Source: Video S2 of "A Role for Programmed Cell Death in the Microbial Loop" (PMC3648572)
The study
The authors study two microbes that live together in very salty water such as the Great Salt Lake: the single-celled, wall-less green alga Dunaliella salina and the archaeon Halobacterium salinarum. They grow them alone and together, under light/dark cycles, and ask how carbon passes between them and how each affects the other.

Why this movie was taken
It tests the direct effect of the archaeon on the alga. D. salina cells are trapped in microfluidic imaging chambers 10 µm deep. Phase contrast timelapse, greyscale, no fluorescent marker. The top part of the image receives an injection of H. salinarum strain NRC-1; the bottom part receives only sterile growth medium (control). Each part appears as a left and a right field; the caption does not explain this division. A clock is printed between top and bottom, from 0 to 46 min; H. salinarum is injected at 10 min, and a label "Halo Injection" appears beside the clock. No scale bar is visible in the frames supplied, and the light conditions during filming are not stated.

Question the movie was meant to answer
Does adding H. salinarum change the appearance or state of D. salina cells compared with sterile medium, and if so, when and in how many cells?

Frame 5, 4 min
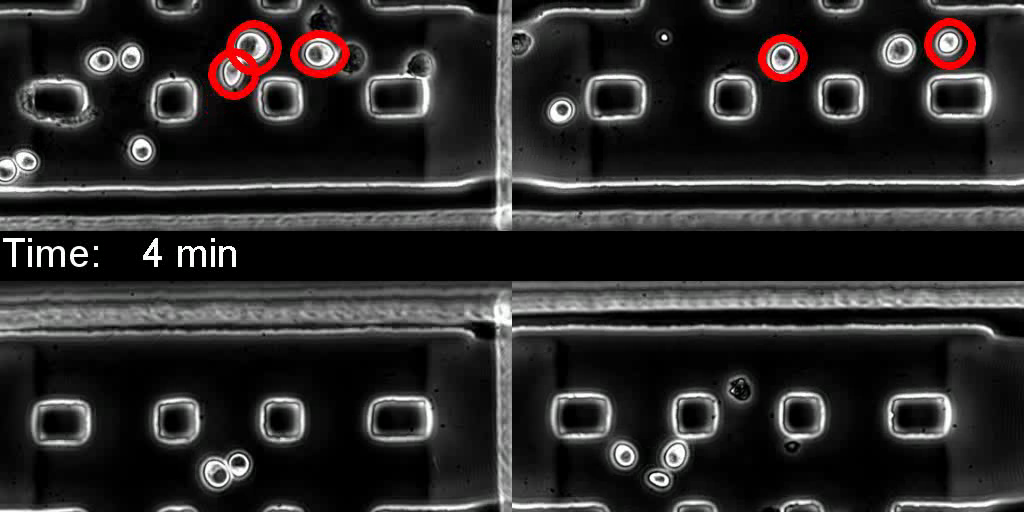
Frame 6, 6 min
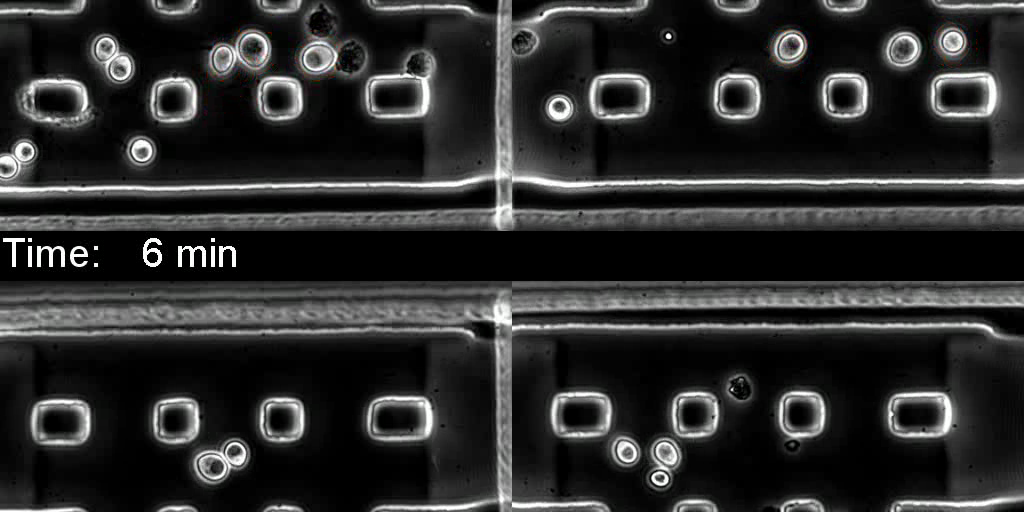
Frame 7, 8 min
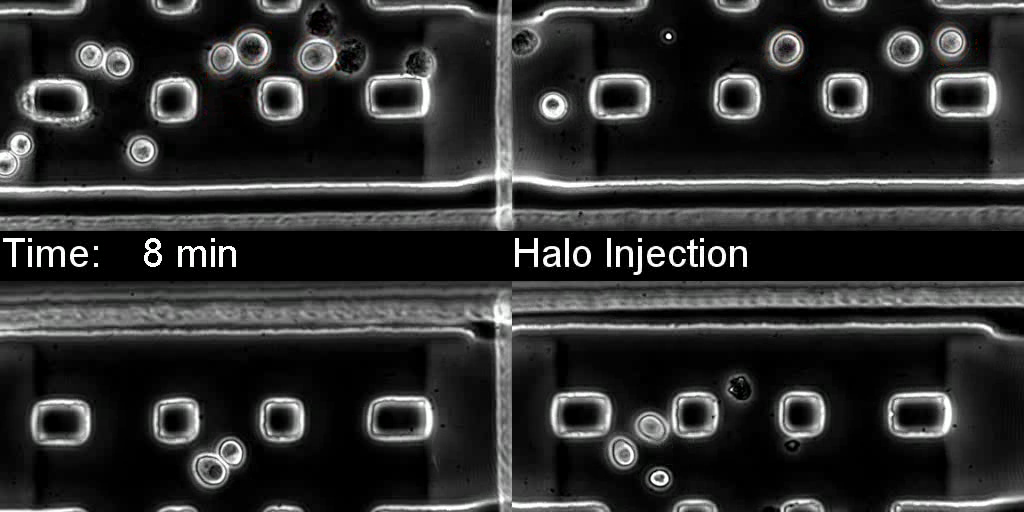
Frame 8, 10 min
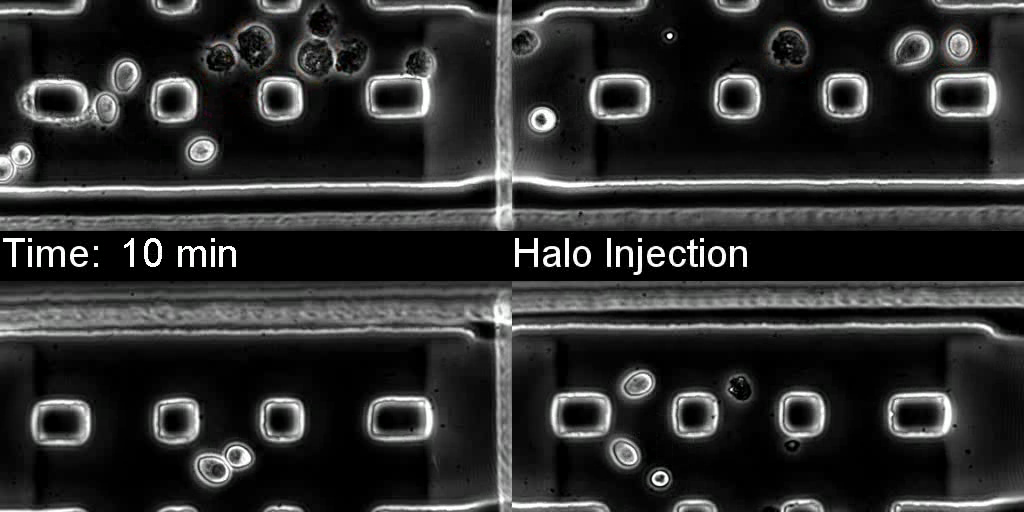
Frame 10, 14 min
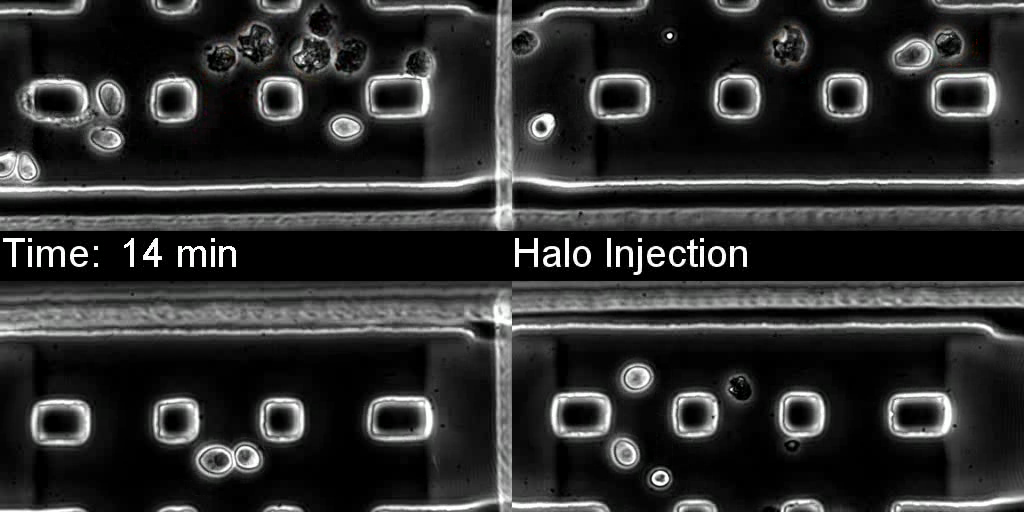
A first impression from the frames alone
Pre-injection spreading and greying look graded by cell size or place, as mechanical squeezing would predict, and the dead come from the affected group. Frames: between 4 and 8 min many larger lane cells become broader and greyer in both treatments. The smallest control cell, the compact treated cell over the paler edge zone and the pair at the other treated edge seem to stay small, bright and dark-centred. The deaths fall among the spread lane cells. Inference: uniform dilution should swell every cell, whereas a lowered chamber ceiling would flatten only cells taller than the gap. Squeezing could then prime cells to burst at injection. Controls also spread without dying, so squeezing alone was not enough. I see the edge cells' lack of spreading by eye and have not measured it; the depth of the edge zone is unknown.

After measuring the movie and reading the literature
Algae in both chambers widen before cell deaths
In the minutes before some algae die, 15 of 16 measured algae in the treated and control chambers widen by about a fifth, edge cells included, which suits mild dilution but does not exclude squeezing of cells that were already confined.

No pressure, salinity or chamber-height record exists for this movie, and the model test that could have ruled out squeezing did not. The cause of the change is therefore untested.

What is seen is clear. Dunaliella has no rigid wall, so its outline reports both water uptake and flattening. I traced the dark phase ring round live cells. Outlines vary by about 1.6% between frames 2 and 4, yet by 8 min 15 of 16 cells have gained 16-27% in area, in both arms; the smallest control alga gained 10%. The change is under way at 6 min, before the injection label.

The first reader's claim that edge cells are spared fails in 2 of 2 measurable cases: +16%, and about +25% by a less certain threshold outline. Both stay bright with dark centres, so look unchanged by eye. Grading of spread by size is weak and rests mainly on one small alga.

Squeezing free spheres under a lowered ceiling predicts too little spread in small cells and too much in large ones. But if cells were already confined, which a 10 µm trap makes plausible, squeezing fits slightly better than uniform growth with all 16 cells and ties once the smallest is left out. I still favour mild dilution, at about even odds: edge cells spread, pillar rims change in both arms, and wall-less algae are known to change and regain volume in osmotic stress. By 46 min four treated cells are near starting size while four larger controls stay 12-16% enlarged. The arms may have had different media, or different pressure. Debris argues against a focus shift, but dead ghosts did change.

Greying does follow size. All five dying algae had dimmed 28-37% by 8 min, against one of six treated survivors in that range and no control, though one control dimmed 27%. The contrast is p=0.017, post hoc, and p=0.052 once size is allowed for; three of the five lie close together. Size and spreading do not separate the dying from survivors. The label shows at 8 min though the legend says 10, so even 'before injection' is secure only to 6 min.

The source text and viewed figures 1, 4, 5 and 6 do not mention this shared change. The response is probably ordinary; the use is a warning that the killing test began on cells already altered. Matched media, a tracer dye and height beads would decide.

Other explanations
1) Squeezing of already confined cells by a lowered ceiling, about 27%. For: best fit with all 16 cells (gap about 20 to 15 px), driven by one small cell; trap is 10 µm deep, so confinement is plausible. Against: 2 of 2 edge cells spread; small cells T4e and D5 (20 px) gain 16% and 21%; the fit needs a 25% height drop that nobody recorded. Squeezing from free spheres is disfavoured: it predicts 0-9% for cells <21 px and 27-37% for >25 px, against 10-25% and 18-25% seen.
2) Biological response to light or handling without medium change, about 13%. For: dying cells dim strongly. Against: 5 of 5 controls also enlarge and survive, and pillars change too.
3) Focus or optical change only, about 8%. Mixed: control debris keeps correlation 0.98-1.0 and a dot 0.94-0.97, but three dead ghosts fall to 0.87, 0.83 and 0.58 by frame 7 and fade in both arms.
4) Early arrival of the archaeon alone, about 2%: controls change equally. The injection label already shows at 8 min while the legend says 10 min, so 'pre-injection' is secure only up to 6 min.
For the dimming-death link: size, internal structure, or position (three of five dying cells lie close together) are not separated from a pre-rupture state.

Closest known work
PMC3648572 (source, opened): same movie; reports death after H. salinarum, not the shared widening, the dimming or the different recovery.
PMC3237467 (nearest known, passages opened): D. salina in osmotic shock; states that adaptation is marked by return to the original cell volume, and that glycerol falls under hypo-osmotic stress. Same kind of response. Differs: large imposed shocks, calcium and glycerol assays, no archaeon; no single-cell area tracking in the passages read.
PMC4297879 (passages opened): D. viridis under hypotonic drift over days; morphological changes and lipid particle release beyond lysis.
PMC3366960 (search result only): glycerol enzymes under osmotic stress.
Searches on microfluidic Dunaliella and on cell compression gave no close match. Left as new: only that this killing test began on cells already altered in both arms, and a tentative dimming-death association in 5 deaths.

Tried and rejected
First ring fits caught outer halos or cut elongated cells (T1, T2, T6, T7e after frame 7); not used for the 0-8 min result. Frame 5 unusable for some cells under the authors' red rings. T1 0% and T2 +40% attributed to an identity swap and reported both ways. Threshold area rejected as the main measure because brightness changes; used only for T7e, and inconsistent on T4e. Thresholded pillar area unstable. Dead ghosts unsuitable as focus references because they change in both arms. Late T2 areas unreliable in several frames. My earlier claim that uniform growth clearly beats squeezing was withdrawn: it held for free spheres only, not for already confined cells.

